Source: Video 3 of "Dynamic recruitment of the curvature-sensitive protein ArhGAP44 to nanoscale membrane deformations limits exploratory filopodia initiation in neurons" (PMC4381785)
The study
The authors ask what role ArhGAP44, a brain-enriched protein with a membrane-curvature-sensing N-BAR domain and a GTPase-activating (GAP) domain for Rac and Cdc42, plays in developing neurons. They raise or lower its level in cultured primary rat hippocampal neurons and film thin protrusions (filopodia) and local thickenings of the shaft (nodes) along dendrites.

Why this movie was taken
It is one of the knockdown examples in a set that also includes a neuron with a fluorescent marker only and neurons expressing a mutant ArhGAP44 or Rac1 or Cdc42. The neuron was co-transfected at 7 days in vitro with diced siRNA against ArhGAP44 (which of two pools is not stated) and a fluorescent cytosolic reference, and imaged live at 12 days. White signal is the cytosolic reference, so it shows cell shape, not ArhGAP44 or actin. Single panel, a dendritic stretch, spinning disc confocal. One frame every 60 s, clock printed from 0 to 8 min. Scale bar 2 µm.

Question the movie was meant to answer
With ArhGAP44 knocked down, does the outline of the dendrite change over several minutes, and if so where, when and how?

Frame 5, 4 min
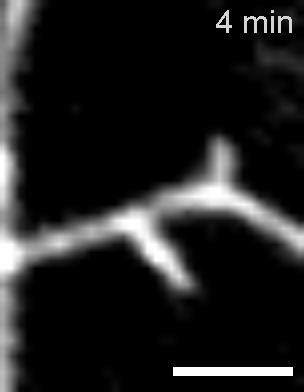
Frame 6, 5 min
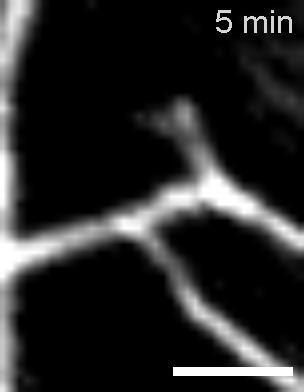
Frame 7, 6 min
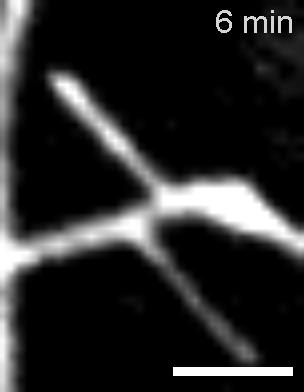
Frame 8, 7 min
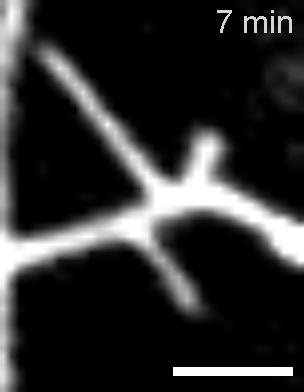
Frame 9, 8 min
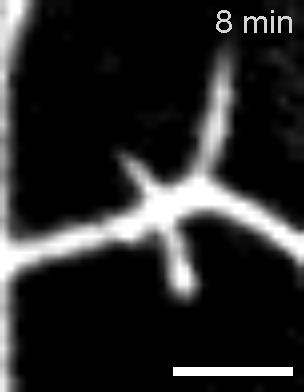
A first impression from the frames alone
A filopodium repeatedly returns to one point off the shaft while its root slides to the shortest path, as if the tip were held. Seen: the tip at 4 min, the sharp bend at 5 min and the tips at 7 and 8 min all fall within roughly 0.3 to 0.4 µm of each other, although the filopodium reached 3.7 µm or more in between. At 8 min the tip is swollen, the root has moved about 0.4 µm distally along the shaft, the old node is left bare, and the process now stands nearly perpendicular to the local shaft. Known: membrane tethers under tension can slide their roots on fluid membrane to minimise length. Inference: a substrate or unlabelled-axon adhesion forms near the 4 min tip, later growth takes a new heading from it, and retraction stops there. The tensed filopodium then shortens by sliding its root rather than by losing its tip. This links the bend, the halt and the root shift, which the notes treat separately. A root that leaves its node would also mean that a node marks where a filopodium starts, not where it stays.

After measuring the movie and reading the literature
Filopodium re-uses one spot; holding not shown
In one dendritic filopodium, the tip returns to within 0.4 µm of an earlier position while the base appears about 0.4 µm further along the dendrite, but the new base gives little or no shorter path, and with one picture a minute a replaced filopodium explains this as well as a held tip.

First, what cannot be tested: whether the filopodium at 8 min is the one seen at 7 min, and whether its tip adheres to anything. There is one cytosolic image per minute and one event, and no comparable control movie was opened.

What is seen, in 1 filopodium: the tips at 4, 7 and 8 min and the 5 min bend lie 0.11 to 0.38 µm apart, after the tip had been more than 1.2 µm further out. Between 7 and 8 min the proximal part shifts 0.36 µm along the shaft, leaving the old node bare. Drift is 0.05 µm.

The proposed cause is not supported. Root sliding to the shortest path should shorten the process and make it more perpendicular. The angle is 72 to 89 degrees at 7 min and 69 to 82 (acute) at 8 min. Measured from the 8 min tip, the new root is no nearer than the old node by three of four usable shaft references, and 0.02 µm nearer by the fourth. There is almost nothing to gain, so this test weighs mildly against the idea and does not exclude it. The bend is about 18 degrees and is gone at 6 min.

The return is less telling than it looks. From 4 to 7 min the process keeps its root and nearly its heading, so its tips share a track. A simulated fresh process ends within 0.4 µm of an earlier tip in 14 to 29% of cases and crosses the old path in 33%. The tighter matches are rarer, 3 to 7% for the 7 min tip and 1 to 2.5% for the 4 min tip, which counts against coincidence, though those targets were chosen afterwards. Another protrusion in this movie reaches nearly the same place at 4 and 7 min while absent at 6 min.

Of 5 other movies opened, 1 (Video 6) shows a partly similar pivot, also in a knockdown cell with a swelling shaft. Others do not, mostly judged by eye.

The paper's figures show filopodia collapsing within about a minute at 5 and 10 s sampling, so replacement between frames is plausible. The figures and passages examined do not describe tip return or root displacement. The nearest known result is redirected growth at tip adhesions with myosin X.

Most likely: retraction along a track, then replacement or carriage of the base by the remodelling shaft (0.75 together, inferred). A contact with a moving base keeps 0.1.

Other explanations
1. Held tip with root sliding to shorten the path: about 0.07. For: tips at 7 and 8 min 0.26 µm apart, root offset, brighter tip, Video 6, and one of the shaft references puts the new root 0.02 µm nearer. Against: the other references give no gain, the process is no more perpendicular, the tip itself moved, and at 5 and 6 min it lay more than 1.2 µm beyond the supposed holding point. 2. A transient contact that redirects growth or pauses retraction, without root sliding for length: about 0.15. For: bend near the 4 min tip; known with myosin X. Against: bend only 18 degrees and gone at 6 min; no adhesion marker. 3. Artefact: about 0.03. Drift is 0.05 µm and frames differ; saturation hides the root inside the shaft, and focus could change tip brightness.

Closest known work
Nearest: PMC5651867 (passages opened): myosin-X filopodia in COS7 cells pause or retract, then extend again with a sharp change of direction at a site with vinculin, Arp2/3 and integrin. Same: bend near an earlier tip. Differs: not neurons, no root movement. PMC8960877 (passages opened): filopodia sweep, bend and shorten by twist; no root shift along a shaft. PMC2910478 (passages opened): lateral filopodia move along a leading edge, others anchored by focal complexes; not dendrites. PMC3788765 (passages opened): hippocampal dendritic filopodia protrude repeatedly and make transient contacts; no root tracking in what was read. PMC6689027 (abstract only): tip adhesion under pulling. Left as new: only the unexplained root offset with tip return in one dendritic filopodium; no direct match in searches.

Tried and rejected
My first draft said the new root is farther from the tip; repeated with own-frame axis and edge, this depends on the reference, so it is now stated as little or no gain. Drift as cause of the root offset: rejected. Common crossing of five traces as proof of an anchor: rejected, four are not independent. Integrated brightness as proof of identity: does not discriminate. Video 1 as jitter scale: usable only for a stable protrusion (root range 0.34 µm over 44 frames). The chance model assumes uniform headings and lengths, and targets were chosen after the event.

